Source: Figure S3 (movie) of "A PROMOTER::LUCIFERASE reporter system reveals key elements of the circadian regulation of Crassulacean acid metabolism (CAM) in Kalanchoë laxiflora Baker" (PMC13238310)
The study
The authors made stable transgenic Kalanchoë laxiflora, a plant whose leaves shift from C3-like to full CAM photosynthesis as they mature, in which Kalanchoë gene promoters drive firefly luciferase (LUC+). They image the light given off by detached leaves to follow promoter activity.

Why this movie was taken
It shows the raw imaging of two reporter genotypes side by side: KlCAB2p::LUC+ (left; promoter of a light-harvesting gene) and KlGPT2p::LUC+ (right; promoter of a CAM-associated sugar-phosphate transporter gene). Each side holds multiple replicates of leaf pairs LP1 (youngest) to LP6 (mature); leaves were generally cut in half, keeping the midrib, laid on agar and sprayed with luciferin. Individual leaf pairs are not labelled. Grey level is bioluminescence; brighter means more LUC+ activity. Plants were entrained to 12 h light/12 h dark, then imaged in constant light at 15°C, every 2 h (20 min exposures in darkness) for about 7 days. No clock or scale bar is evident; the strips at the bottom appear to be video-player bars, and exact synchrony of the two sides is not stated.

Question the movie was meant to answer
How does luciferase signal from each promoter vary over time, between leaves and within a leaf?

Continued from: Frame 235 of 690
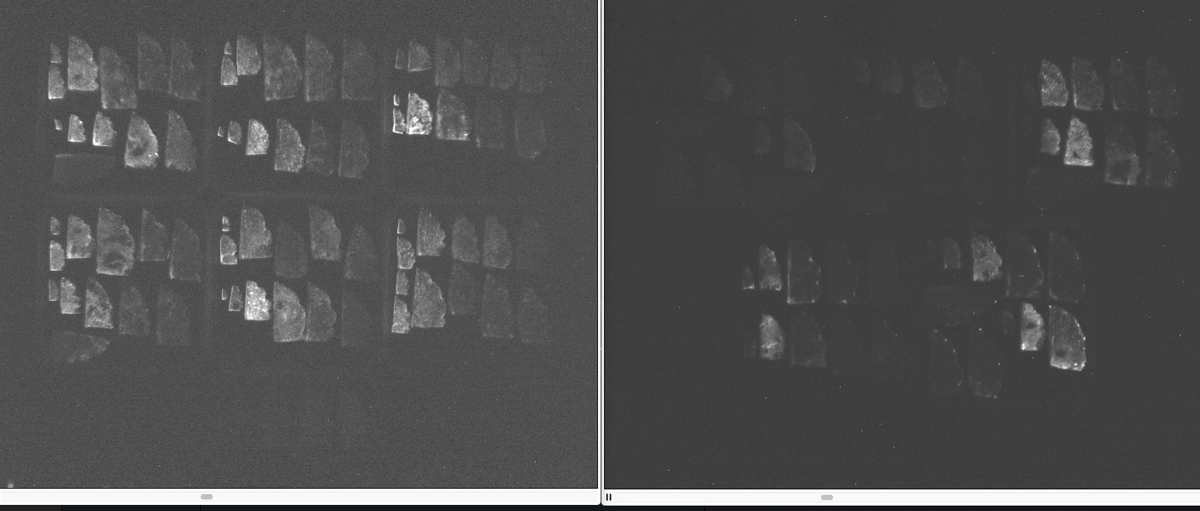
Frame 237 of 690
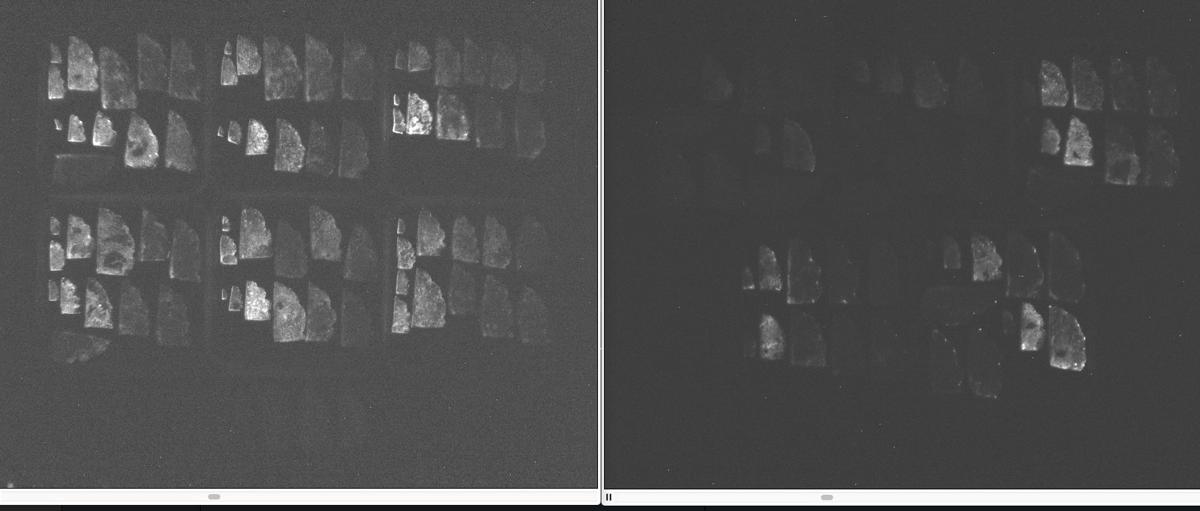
KlCAB2 promoter activity keeps climbing out of its trough, and the recovery now reaches leaves of every size. In one new exposure, nearly every half brightens: mid-sized and larger ones, including the largest and dimmest, gain about 15-25%, and the smallest about a tenth. Their mesophyll cells are clearly making luciferase faster than it is inactivated. The smallest leaves gain least, as expected if young cells are already close to their peak while older cells are in the middle of their rise; this fits an age-related lag better than a missing rhythm in mature tissue.

The rise is uneven within leaves. Two halves brighten around dark central patches that stay dark, so cells there may be damaged, poorly supplied with luciferin or expressing weakly, rather than simply late. The faint fork is still visible in one patch; vein expression and substrate delivery both remain possible.

KlGPT2 leaves show no visible change and probably no new exposure, so this does not indicate a plateau.

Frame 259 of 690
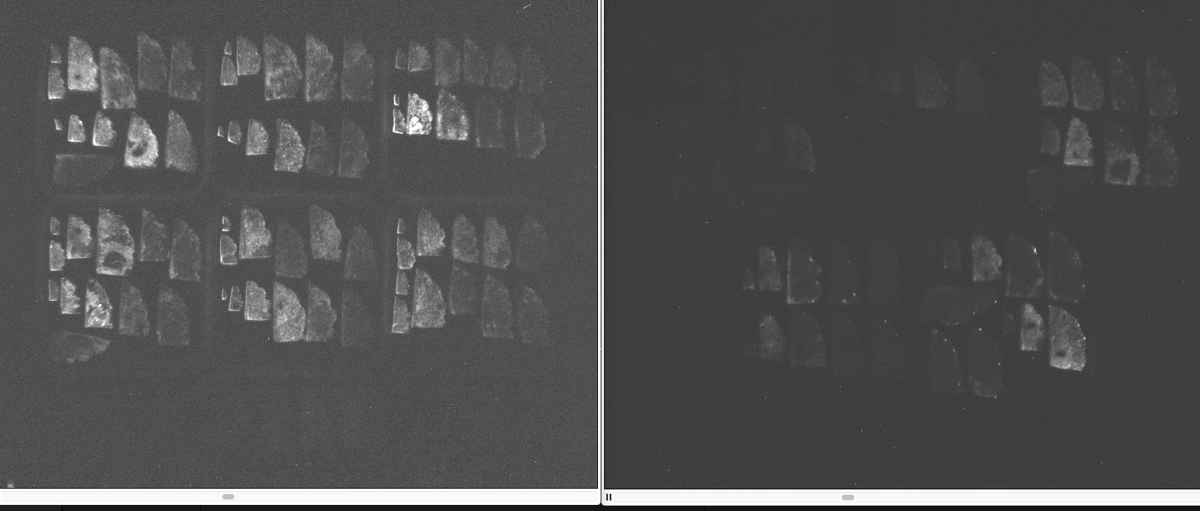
Leaves in both genotypes are separating by phase, with small ones already past their third peak while larger ones are still rising or cresting. Two small, brightly speckled KlCAB2 halves lose light stepwise across the blade, as young cells again make less luciferase than is inactivated. Meanwhile, halves with dark central patches brighten around them, and larger halves of all sizes gain about 20-30%, so broad, rounded leaves become clearer. Falling and rising neighbours argue against a general sensitivity shift, and the late gain in large leaves favours a lag over simple damping.

KlGPT2 follows the same order: small and mid-sized halves lose about 30-65%, roughly a day after their previous fall, while the largest bright half gains slightly and crests late in the interval. Other large halves strengthen by about a tenth, one of them around its base, and faint outlines of broad leaves emerge. Mature tissue therefore probably runs later for this promoter too, although margin foci may still reflect wounding or luciferin uptake. The dark patches persist, so weak expression, damage or poor supply there remains likelier than delay.

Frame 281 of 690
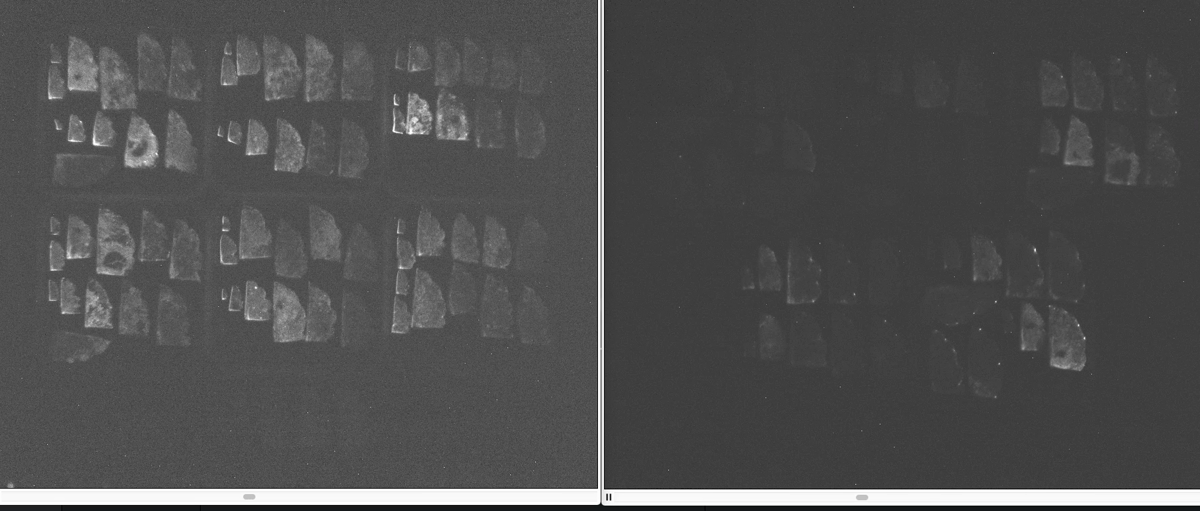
KlCAB2 promoter activity is now falling in leaves of nearly every size, so the third downswing is spreading through most expressers. Over three exposures, small and mid-sized halves lose about a quarter to a third of their light stepwise across their mesophyll. The halves with dark central patches, which were still brightening before, now ease too; larger halves lose about 15%, and the largest less than a tenth. The lag between leaf ages is therefore probably a few hours rather than a large phase difference, and the smaller loss in mature leaves is what a later start to the fall would give.

Cut edges of the smallest halves and vein-like lines in one dark patch persist as nearby mesophyll dims, and point-like foci sharpen in one mid-sized half. Local luciferin access or wounding could sustain these sites.

KlGPT2 mesophyll also declines. Several small halves are already close to their floor, mid-sized halves lose about 15-30%, and the largest bright half, which was cresting before, now loses about a fifth. Several other large halves lose less and margin foci remain. Its fall begins later than that of the small leaves, which continues the earlier pattern.

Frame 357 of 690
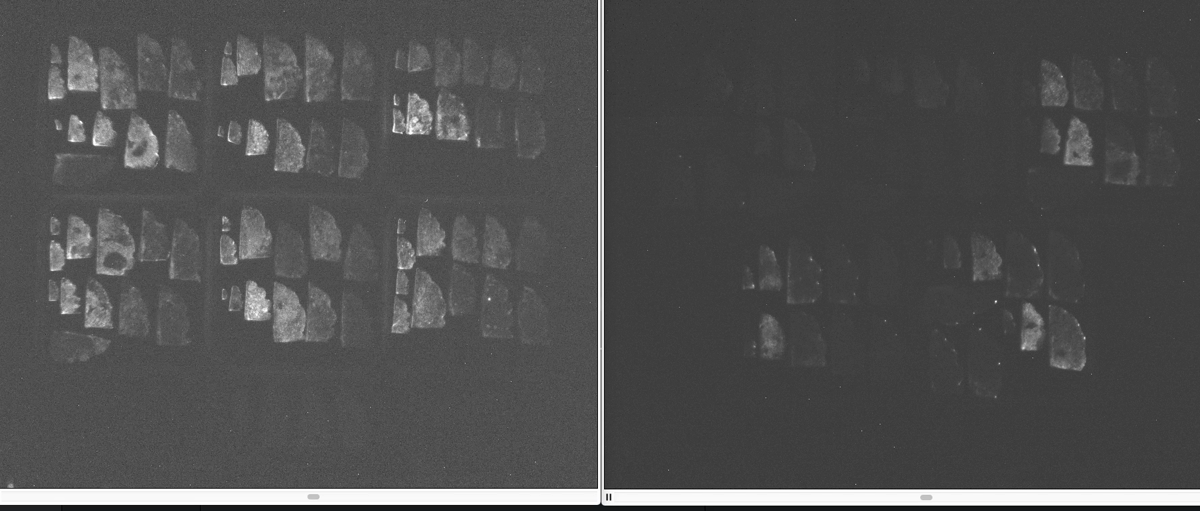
Leaf cells in both genotypes pass through another trough and begin a fourth rise. If exposures are 2 h apart, it comes again about a day after the last, so the clock is still driving both promoters after several days without outside time cues.

KlCAB2 output stays low early in the interval, then two small-to-mid-sized halves brighten first, with speckles across the mesophyll. Larger halves, including those with dark central patches, bottom out a few hours later and then follow; even the largest, dimmest leaves regain about half of their trough level. This repeats the young-first order and shows that mature cells cycle too. The fine lines inside one dark patch vanish and do not return as the surrounding blade recovers, suggesting lost expression or luciferin supply there rather than a delay.

KlGPT2 mesophyll also rebounds first in smaller halves, to about two to three times its trough level. The largest bright half keeps fading longer, then regains about 40% late in the interval, and another large half recovers by about a quarter, so their dimness is at least partly lag. Margin foci persist on some leaves but fade on others; some may mark crenation notches, where Kalanchoë can form plantlets, though wounding remains possible.

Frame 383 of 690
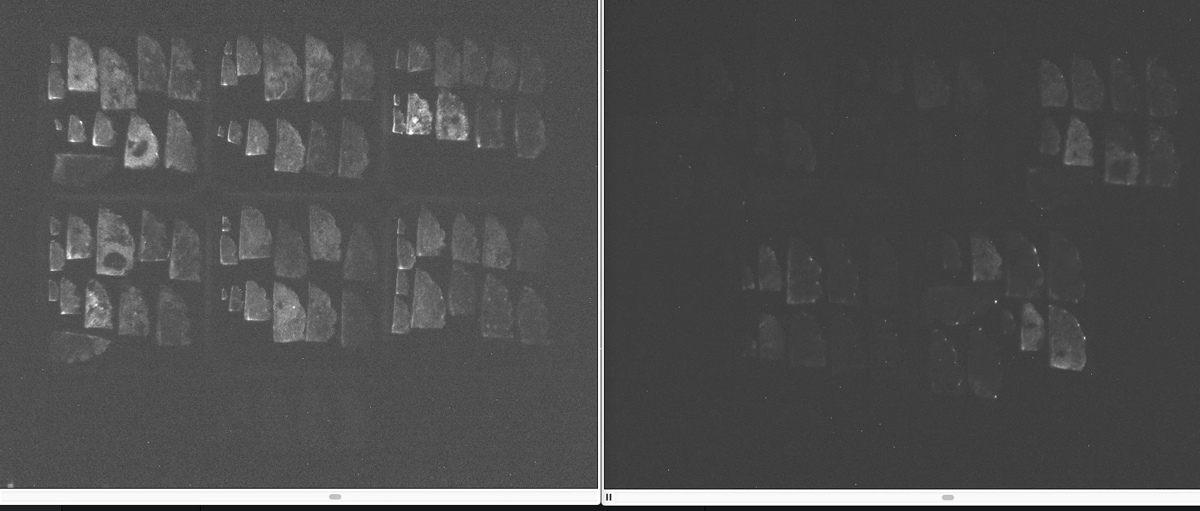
Small and mid-sized leaves have passed their fourth peak, so their mesophyll is again losing luciferase faster than it makes it. The two speckled KlCAB2 halves that rose first now fade first, in steps over perhaps three exposures. The halves with dark central patches hold longer and only ease at the end, while the largest leaves barely change.

KlGPT2 mid-sized halves also dim progressively. The largest bright half holds its level, another large half strengthens around the base of its blade, and faint outlines of broad leaves emerge again, as in the previous cycle. This repeat favours a real lag in mature tissue over damping alone.

The KlGPT2 falls now recur at nearly even intervals. If the movie spans seven days evenly, the free-running period is slightly over 24 h, probably about 26–27 h. Bright points sharpen in one KlCAB2 half and along some KlGPT2 margins as nearby mesophyll dims, suggesting local wounding, luciferin access or distinct margin cells not tied to the blade's phase.

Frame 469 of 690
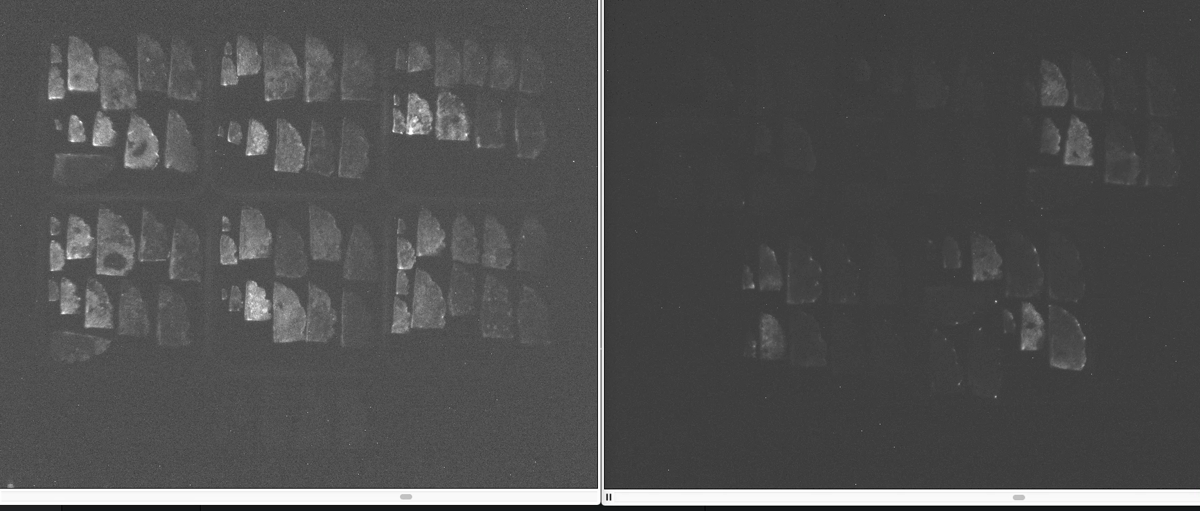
Mesophyll cells in both genotypes pass through another trough and begin a fifth rise, so their clocks still drive both promoters late in the recording. The KlGPT2 upturns recur at nearly even intervals, supporting the estimated free-running period of about 26–27 h.

KlCAB2 output declines first, including around the dark central patches. Several small-to-mid-sized halves then recover, two strongly and with speckles across the blade; other small halves follow. Larger halves reach their trough several hours later and then recover as well: blades around dark patches regain about 45%, and even the largest leaves rise by about 40%. The age order therefore repeats, with a clear rhythm in mature cells. The bright points in one KlCAB2 half faded as its blade declined, so my suggestion that they escape the blade's phase no longer holds there.

KlGPT2 activity rebounds mainly in smaller and mid-sized blades, while the largest bright half and other large halves sink to a late trough and have regained only about a fifth. A focus at the corner of one of the smallest halves brightens with its blade, whereas foci on some large leaves do not clearly follow theirs, so these sites probably differ in origin; waning luciferin or wound effects remain possible.

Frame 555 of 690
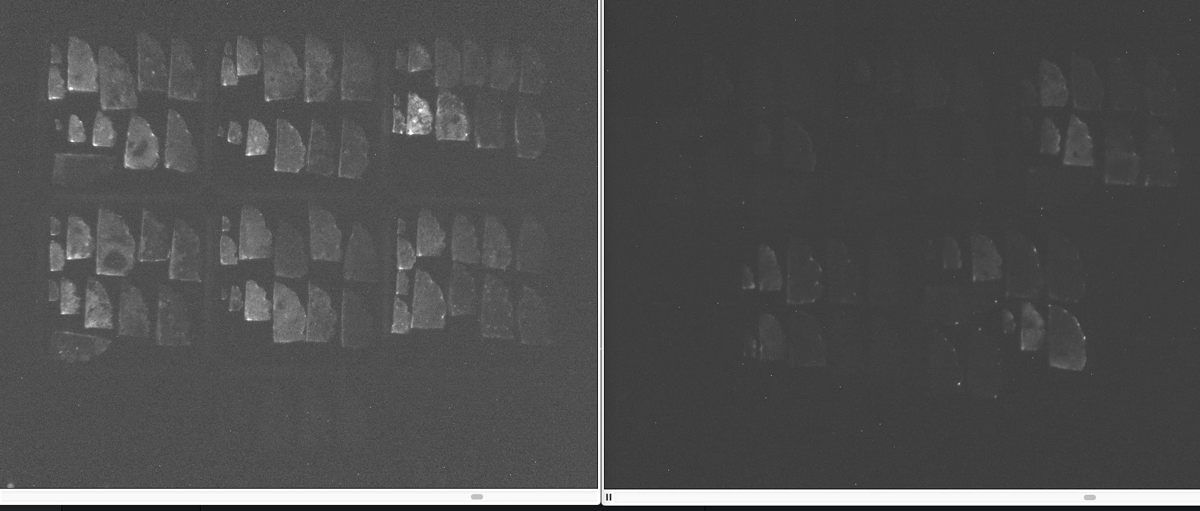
Mesophyll cells in both genotypes pass their fifth peak and lose light, and the youngest then start to climb again. KlGPT2 activity falls early in the interval in small and mid-sized blades, reaches a trough about midway, and then begins to recover in several small halves. Large halves such as the patchy ones crest later and are nearer their trough at the end; the largest bright half holds for much of the interval before easing, with its margin standing out. This order repeats earlier cycles and supports a lag in mature tissue.

KlCAB2 leaves show the same sequence. Both brightly speckled halves fall to roughly half their peak within a few exposures, lose much of their mottling, and then partly recover by the end, so leaves of similar size stay close in phase. Larger halves, including those with dark patches, are still rising at first, crest several hours after the small ones, then decline to a trough as the small ones climb. In one small half, a central focus sharpens while its blade is dim, so local cells may be less rhythmic or better supplied with luciferin.

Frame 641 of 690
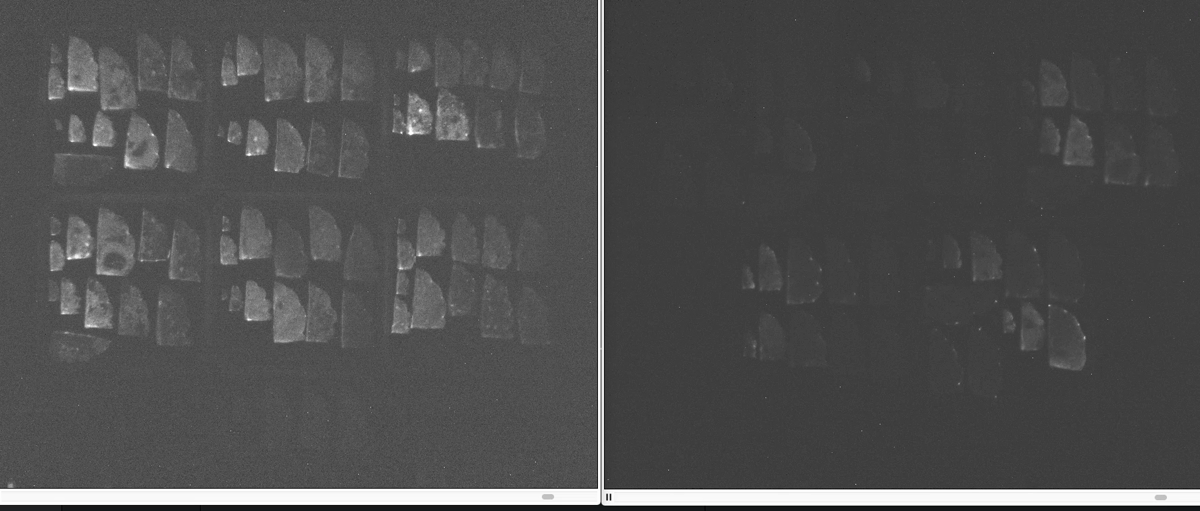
Mesophyll cells complete a sixth rise and then begin losing luciferase again, so both promoters keep cycling near the end of the recording. KlGPT2 activity jumps in small and mid-sized blades, stays high briefly, then falls in steps. The largest bright half strengthens mainly toward its base and margin as these smaller blades dim, and broad, faint leaves become visible again. This repeated order supports a later phase in mature tissue, and the timing of the rise still fits a period of about 26–27 h.

KlCAB2 output peaks first in several small halves, early in the interval. Blades with dark central patches brighten later and largely hold while the small halves fade, whereas the patches stay dark, probably from damage, weak expression or poor luciferin supply. In one small half, the central focus is masked as the blade brightens and stands out again as it dims, so those cells may be less rhythmic or better supplied with substrate, rather than simply delayed.

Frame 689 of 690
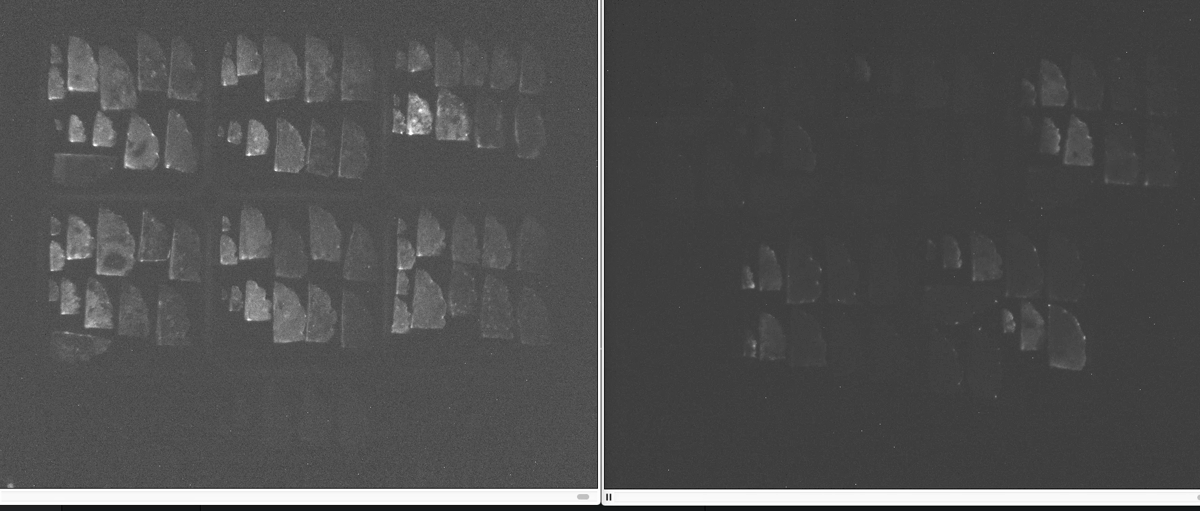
Young mesophyll cells begin a seventh rise as the recording ends, so the clock still drives both promoters. KlGPT2 activity in small halves climbs, with the smallest gaining about a third to two thirds, while several mid-sized blades sink to a trough and lift only near the end, at about the time a 26–27 h period predicts. The largest bright half loses about a fifth as they lift, again suggesting a lag in mature tissue.

In nearly all of the smallest KlCAB2 halves light rises, by about 30%, and the second-smallest gain a little. The half with the central focus also brightens around it. The brightest mottled half regains about 40%, while its larger neighbour and several other large halves ease slightly, and halves with dark patches ease too, so their patches contrast less. Neighbours moving in opposite directions again fit the age-related lag.

Swings in most blades are now less than half of their first-day size relative to the leaf's own light, perhaps through damping as cells desynchronise or luciferin declines. Still, renewed rises after nearly seven days argue that neither substrate nor luciferase synthesis has run out.

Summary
Detached Kalanchoë leaf cells keep their circadian clocks running in constant light and 15°C, and those clocks drive both promoters. Luciferase activity decays within hours (half-life about 4.6 h in Arabidopsis, PMC6613265), so light output broadly follows recent synthesis. At 2 h per exposure, the movie holds 81–82 exposures, or about 162 h. Mid-sized KlGPT2 halves peak at about 6, 31, 57, 83, 111 and 137 h, and small halves begin a seventh rise near the end. Trough spacing gives a period of roughly 26–27 h for both promoters at nearly every leaf size. The smallest halves, presumably youngest, lead and large ones follow about 5 h later. Even the largest, dimmest KlCAB2 leaves cycle, with first-day swings of about half their mean. Swings then shrink, probably through damping, desynchronised cells or waning luciferin. Repeated rises show that neither substrate nor luciferase synthesis has run out.

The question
The movie answers it largely. Over time, both promoters cycle, best shown for KlGPT2 by the rises at frames 123, 235 and 357 and the falls at 149, 259 and 383. Between leaves, the young-first order recurs (frames 135, 237, 259, 383, 641), and KlCAB2 starts about ten times brighter in the smallest leaves than in the largest (frame 1). Within a leaf, tip and base usually cycle within an hour of each other, while veins (49), dark patches (357) and margin foci (161, 357) differ for unresolved reasons. Leaf pairs are unlabelled, and transgenic line and luciferin supply are uncertain. At matched sizes the two promoters peak at similar times after the start of their recordings, but without known start times I cannot compare their true phases.

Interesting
1. The smallest leaves change their expression during the week. Their KlCAB2 light falls by about 80%, while the largest leaves' hardly changes. Several of the smallest KlGPT2 halves dim at first, then cycle upward from about mid-recording, and three clearly end above their starting level (frame 689). Young leaves may be maturing toward CAM after detachment. I am confident of the change, but not of the cause. Measure *KlCAB2* and *KlGPT2* transcripts and nightly malate in detached and attached young leaves, with a constitutive luciferase control.

2. Mature leaves lag young ones by about 5 h at nearly the same period. In Arabidopsis, older leaves instead run about 1 h shorter and peak earlier (PMC4861015). The lag is clear; its cause is not. Luciferase loss might differ with age, so test clock-gene transcripts by leaf pair.

3. Local sites behave differently. KlCAB2 vein networks strengthen, shift and fade early (15–71), and dark patches stay dark as surrounding blades cycle (49–357). Some KlGPT2 margin foci cycle with their blade, others build up or fade over days. They could be plantlet-forming notches, wounds or luciferin entry points; confidence in identity is low. Match foci to notches, respray luciferin, and test viability and uncut leaves.

